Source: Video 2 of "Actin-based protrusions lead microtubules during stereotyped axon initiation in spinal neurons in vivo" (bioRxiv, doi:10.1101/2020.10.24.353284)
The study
The authors film individual newborn neurons in the spinal cord of living zebrafish embryos, imaged from 16 hours post fertilisation, to study how and where an axon is first formed in the intact animal.

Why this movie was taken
It is part of the basic description of axon initiation, with no drug treatment or mutation mentioned for it. Cells were labelled sparsely and at random by injecting mRNA for a membrane marker, shown here in green; which membrane construct was used is not stated for this movie. It is a single panel: one neuron, confocal z-stacks reconstructed as a transverse view of the spinal cord. The directions are not labelled in the frames, and neighbouring cells may have been edited out. The printed clock runs from -105 to 240 min over 24 frames, about 15 min apart if evenly spaced; time zero was chosen by the authors. White arrowheads and arrows were added by the authors. Scale bar 10 µm.

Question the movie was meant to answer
Does the neuron extend protrusions during this period, and if so, where on the cell body, how many, and how long does each last?

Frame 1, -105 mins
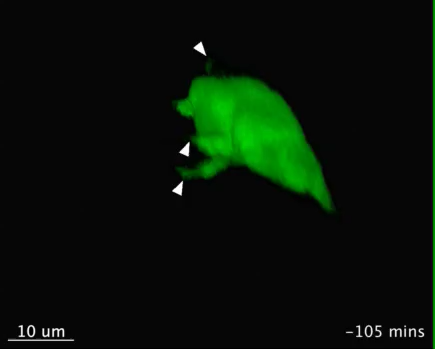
This is a newborn neuron in the spinal cord of a living zebrafish embryo, at the stage when it must turn a compact, unpolarised-looking body into one that bears a single axon. Zebrafish spinal neurons are born from neuroepithelial cells spanning the apical midline to the basal surface. Before making an axon they send out and withdraw two long basal protrusions along the head-tail axis, then detach apically (PMC6584357); in a transverse view those would point along the line of sight. Protrusions are built by actin pushing the membrane outward. In culture, microtubules become most stable in the neurite that turns into the axon (PMC5575062). The membrane marker shows neither skeleton. Filming in the intact animal asks whether the axon comes from one predetermined spot or from competition among several protrusions.

The neuron is already exploring its surroundings. It carries three protrusions marked by the authors: a faint, thin one about 3 µm long at one corner, and two close together on the opposite side, the longest reaching roughly 8 µm. A fourth, unmarked stub sits between them. All arise from the blunt end, while the opposite end tapers smoothly. In a companion film of this study a neuron of very similar outline has its tapered end at the baso-ventral side, so here the taper probably points baso-ventrally, the smooth convex flank lies along the basal surface and the blunt end faces dorsally and toward the midline. With no axes labelled that is an inference, and one frame cannot say which protrusions will last.

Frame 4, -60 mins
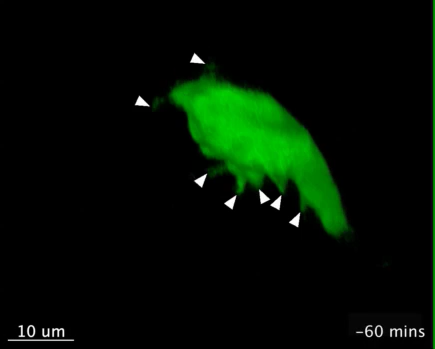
The neuron is replacing its protrusions quickly rather than committing to one, and the active zone reaches from the blunt end along the concave flank to the tapered pole. The 8 µm process was gone within about 15 minutes, and at -90 min the authors mark a fine side point close to the tapered tip, which is no longer distinct by -75 min. Another process then reached about 6 µm from the blunt end and had itself disappeared by -60 min, while the concave flank was already bulging into short points. Seven protrusions are now marked, five of them short (roughly 2-4 µm) and spaced along that flank toward the tapered end, while most of the convex flank stays smooth. My earlier placement of all protrusions at the blunt end therefore held only for that moment.

Such turnover suggests actin-driven extensions that collapse before anything stabilises them, though no skeleton is labelled. The one-sided bias could reflect internal polarity or local contact and guidance cues; if the convex flank is the basal side, it may simply be pressed against the surface of the cord. Length alone has not predicted survival so far. With 15-minute sampling, short-lived protrusions could be missed, and nothing yet identifies the axon site.

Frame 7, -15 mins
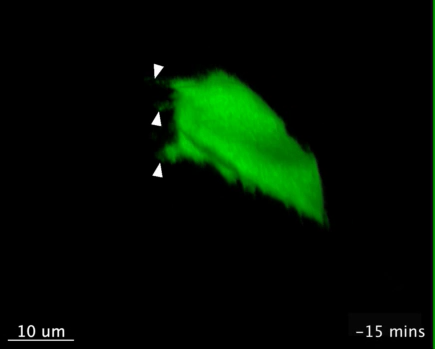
The neuron has dismantled most of its flank cluster and is again concentrating protrusions at the blunt end. By -45 min only one distinct thin process, about 3 µm long, remained on that flank; by -30 min it too had gone, and now the flank bears only short serrations. The cluster was therefore transient, which fits exploratory actin-based extension without lasting stabilisation.

The blunt end now carries three marked protrusions: two faint, thin ones and a broader one at the corner nearest the formerly active flank. That corner has borne a protrusion at every time point since -45 min, so it may be a favoured site, although 15-minute sampling cannot separate one persistent process from repeated regrowth.

The body compacted sharply by -45 min, from about 32 to 25 µm long as it broadened, and has since lengthened again to about 30 µm; a change in rotation or reconstruction could account for part of this. The tapered end put out a thread of about 5-6 µm at -30 min that has since largely gone. As this pole also bore a fine point at -90 min, the thread is probably another short-lived pre-axonal protrusion, with a retraction fibre as the alternative. No axon is identifiable yet.

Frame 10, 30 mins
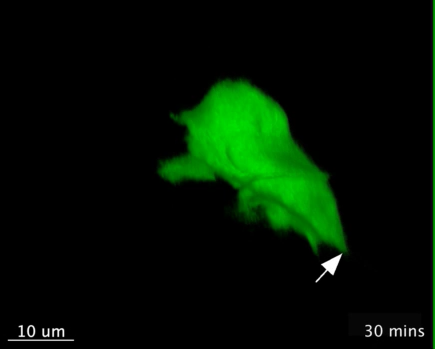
The neuron appears to be shifting from scattered exploration toward a persistent outgrowth at one pole, although the blunt end is still active. At 0 min it carried four marked protrusions: two broad lobes at the blunt end, a faint one at the favoured corner and a tapering spike of about 5-6 µm on the flank. The spike and the uppermost lobe were gone by 15 min, so even thick protrusions collapse quickly.

The tapered pole behaves differently. It had not moved between -15 and 0 min, but from 0 min, when the authors begin marking it with an arrow, it has stayed in every frame and advanced roughly 5 µm while the top of the body barely moved. It is therefore the best candidate for the nascent axon, though still a pointed cone, now with a second small point beside it, rather than a slender axon. What holds it in place is not visible. In companion films of this study, F-actin already collects at the baso-ventral pole an hour before this stage, few growing microtubule ends enter the nascent axon in its first 30 min, and one neuron formed an axon-like ventral protrusion in nocodazole, so actin is a likelier support than microtubules at first.

At 30 min an unmarked, broad process of about 8 µm projects from the favoured corner, and short protrusions fringe the flank, so exploration has not simply stopped.

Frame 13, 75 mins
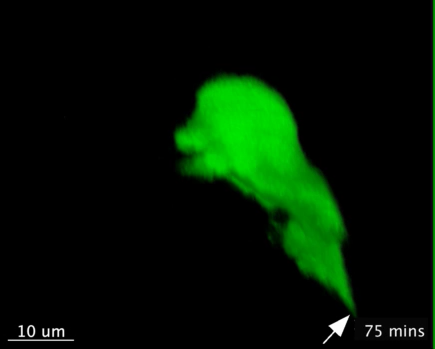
The neuron is now committing growth to its tapered pole, which strengthens the case that this is the nascent axon. The tip advanced about 10 µm while the rounded body stayed almost in place, so the cell lengthened rather than migrated. Most of the gain, roughly 7 µm, came by 45 min, when the tip was split into a few fine points. By 60 min these had given way to a single spike and growth had slowed. Little advance is visible after that, though the clock box could hide a thin extension. The splayed points probably reflect growth-cone-like actin exploration, with microtubules then consolidating one path, but neither is labelled.

The blunt end has not fallen silent. Its 8 µm process was gone by 45 min, a broad lobe swelled there by 60 min, and two short lobes remain now. The flank still makes small, changing protrusions. Axon growth therefore coexists with exploration elsewhere: any inhibition spreading from the axon is not yet complete.

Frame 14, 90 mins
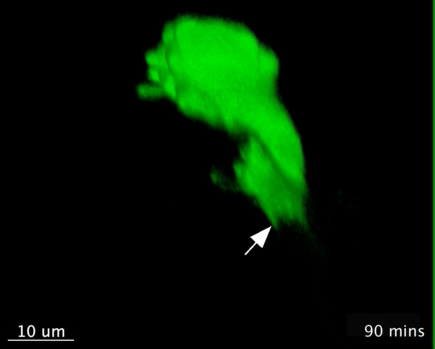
The growing pole has widened from a single spike into a broad, ragged front, as a growth cone does when it pauses to explore, while the rest of the neuron stays active. The whole cell shifted in one interval, the top of the body by about 10 µm and the leading tip by about 15 µm in the same general direction. The shared part is probably mostly drift or reframing, so I judge growth relative to the body. On that basis the cell is roughly 4-5 µm shorter, because the former spike has gone. A very faint, broken haze runs past the convex corner of the front, but similar faint signal also lies apart from the cell, so a true withdrawal of the spike is more likely than an axon too dim to resolve, without excluding it.

A groove now separates the main shaft from a sheet-like fold on the concave flank, where a faint process of about 4 µm projects near the growing pole. The blunt end has replaced its two lobes with about three short protrusions, and the convex shoulder, largely smooth before, bulges. The arrow shows that the authors still follow this pole, but steady elongation has not resumed.

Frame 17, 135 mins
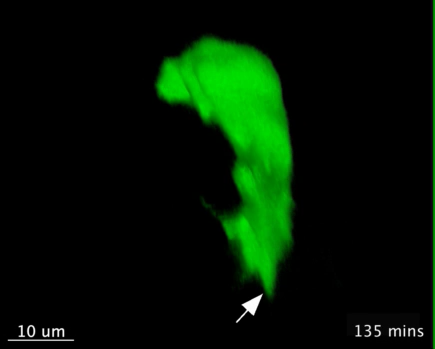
The neuron has resumed building at its leading pole, turning the broad front back into a directed tip. Measured from the top of the body, the pole advanced about 7 µm, fastest between 105 and 120 min, then almost stopped. Because it had shortened by 90 min, the net gain since 75 min is only about 3 µm. The ragged edge first became two points, then one leading spike with shorter fringes beside it. This spread-then-select cycle resembles growth-cone exploration, probably followed by microtubule consolidation. The faint trail seen at 90 min did not become the growing tip, which weakens the hidden-axon explanation further.

A side process on the concave flank has been present in every frame since 90 min, changing from a stub to a cone to a curved thread. It stayed about 22-25 µm from the top of the body while the tip moved beyond it, suggesting that extension occurs mainly at the tip. It may be one lasting branch or regrowth at one site.

The blunt end's short protrusions gave way first to a pointed process, at 120 min, and then to a single broad lobe, and the convex bulge has gone. Activity there is reduced but not silenced.

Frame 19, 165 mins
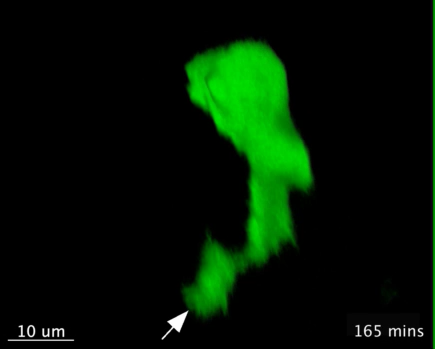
The neuron is becoming recognisably soma plus axon, and its leading tip has turned toward the concave side. By 150 min a step separated the body from a shaft that narrowed from about 8 to 6-7 µm, and the tip gained only about 3 µm as a thin spike. By 165 min that spike was gone. Instead, a lobe about 10 µm long, with short points, extends from the shaft through a thin neck. It probably arose from a smaller prong seen on that side at 150 min: one exploratory point enlarged while the former leader collapsed. This looks like growth-cone steering, perhaps toward the ventral midline, but the unlabelled axes leave that a guess, and the dim neck makes continuity less certain.

The flank process shrank to a nub and then disappeared, so it was not a lasting branch. The blunt-end lobe has largely collapsed to a ragged edge, fitting progressive, still incomplete, suppression of growth away from the axon.

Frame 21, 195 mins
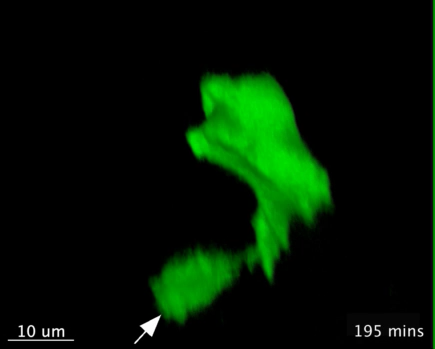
The neuron is consolidating the turn at its leading pole: the lobe that appeared at 165 min has persisted for 30 min and grown, as a growth cone would. It lengthened from about 10 to 14 µm and swung further toward the concave side. Its front moved little by 180 min, then advanced about 5 µm by 195 min, while the body shifted the opposite way, so the gain relative to the body is somewhat larger. A fine, filopodium-like thread on the lobe was gone by 195 min. The shaft narrowed and now ends in a few spikes beside the dim neck, probably side protrusions or remnants of the earlier growth direction. Microtubules probably now favour the turned path, though they are unlabelled.

The soma, fairly smooth at 180 min, has pushed out a new broad protrusion on its concave flank, separated from the blunt-end corner by a cleft. This weakens my reading of progressive suppression at 165 min: an extending axon has not stopped the soma from making protrusions.

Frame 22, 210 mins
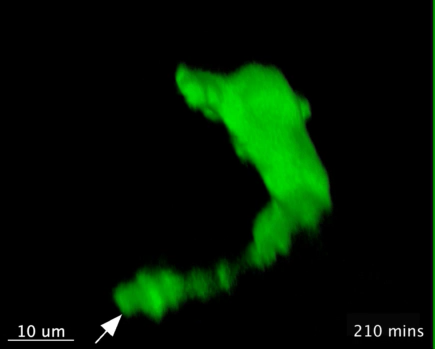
The neuron is now extending a recognisable axon: the leading lobe moves forward like a growth cone and leaves a thinner shaft behind it. Its tip advanced about 6 µm in 15 min while the soma stayed nearly in place, so this is elongation, similar to or slightly faster than the previous step. The turned part now spans roughly 20 µm, with a front about 6-7 µm wide and, trailing it, a beaded, dimmer stretch about 10 µm long and only about 4 µm wide. Microtubules and membrane are probably filling in behind the front, though neither process is shown separately. The spikes beside the neck have gone, which supports their being remnants of the abandoned direction.

The soma remains active. Its broad concave-flank protrusion is no longer separate, while the blunt-end corner now extends about 7 µm. Regrowth, or a swing and merger of the earlier protrusion, could explain this. A nub of about 2 µm has also appeared on the convex shoulder, so even 6 µm of axon growth has not silenced the soma.

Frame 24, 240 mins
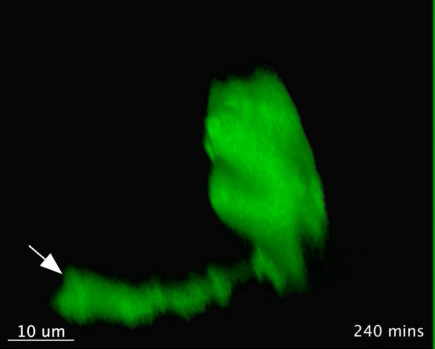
The neuron is lengthening its single axon behind an advancing growth cone, while its soma loses distinct protrusions. The tip advanced only about 2-3 µm by 225 min, when the front was compact and rounded, then about 7 µm by 240 min. The soma's convex edge barely moved, so this is true extension, and the turned part now spans about 31 µm. A short spike on the trailing shaft at 225 min had gone by 240 min, showing that side exploration remains brief.

The blunt-end process shortened, then disappeared; the convex nub gave way to a broader bulge that also flattened. The soma's widest part has moved toward the axon base, where it is about 6 µm broader, while the blunt end has narrowed. Cell contents may have shifted that way, but rotation or reconstruction could produce the same outline. Whether axon outgrowth suppresses protrusion elsewhere stays open: earlier regrowth makes one quiet frame weak evidence.

Overall, many sites explored briefly, including the tapered pole itself before 0 min, yet from then on only that pole persisted, grew and turned into the axon. This favours a biased site over equal competition, without showing what set the bias.

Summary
A newborn neuron can break its symmetry by testing many sites with short-lived protrusions, probably actin-driven, while letting one persist and grow. Only membrane is labelled here, so mechanism comes from other work. In companion films of this study, F-actin gathers at the baso-ventral pole before the axon appears, few growing microtubule ends enter the nascent axon at first, though they reach its tip once it grows, and one neuron formed an axon-like ventral protrusion in nocodazole. Microtubules therefore more likely support later growth than choose the site.

From -105 to -15 min, this neuron extended and withdrew protrusions at its blunt end, along its concave flank and briefly at its tapered pole. From 0 min the tapered pole, marked with an arrow, persisted and crept forward about 5 µm, then lengthened rapidly between 30 and 45 min. Growth then faltered: at 90 min the pole was broad and ragged, and by 135 min it was again a directed tip. Between 150 and 165 min the leading spike disappeared and a lobe took over toward the concave side. That lobe persisted, advanced like a growth cone and left a thinner shaft, spanning about 31 µm by 240 min. The soma kept making protrusions until late and lacked distinct ones in the final frame. The dim neck leaves continuity with the axon likely rather than proven.

By comparison with companion films, the tapered pole is probably baso-ventral. An axon that starts there, runs ventrally and then turns inward fits the usual ventral circumferential course of zebrafish spinal axons, which begin directly from the cell body rather than from an existing protrusion (PMC6584357).

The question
Yes, the neuron extends protrusions; the movie answers number, place and lifetime only partly. The authors marked three at -105, two at -90, one at -75, seven at -60, none at -45, one at -30, three at -15 and four at 0 min, with others left unmarked. Most sat at the blunt end and concave flank; the tapered pole bore a fine point at -90 and a thread at -30 min, and the convex flank stayed mostly smooth. Most lasted no more than one or two frames, roughly 15-30 min or less. The corner site was occupied for longer, but perhaps by repeated regrowth. The exception is the tapered pole, followed from 0 to 240 min, although its leading point changed at 150-165 min. Fifteen-minute sampling, faint membrane, changes in reconstruction and unlabelled axes limit counts, lifetimes and anatomical placement.

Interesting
1. The axon turned by replacing its leader: a spike vanished while a side lobe enlarged (150-165 min). This could be steering by selection among growth-cone points. Moderate confidence, since the join is dim. Imaging every 1-2 min with microtubule plus-end and actin reporters would test whether the lobe is stabilised before the spike collapses.

2. The soma made a new broad protrusion at 195 min and a nub at 210 min while the axon was growing, so suppression elsewhere is at best slow or incomplete. High confidence in the protrusions, low in the mechanism. Laser-severing the axon should increase somatic protrusions if the axon suppresses them.

3. The pole that became the axon had itself made and lost fine protrusions at -90 and -30 min, so what changed at 0 min was persistence rather than the first use of that site. Moderate confidence, from one cell. A basal cue such as Laminin, which orients axon emergence in the zebrafish retina (PMC3087191), could supply the bias; following actin at that pole in Laminin-depleted embryos would test it.

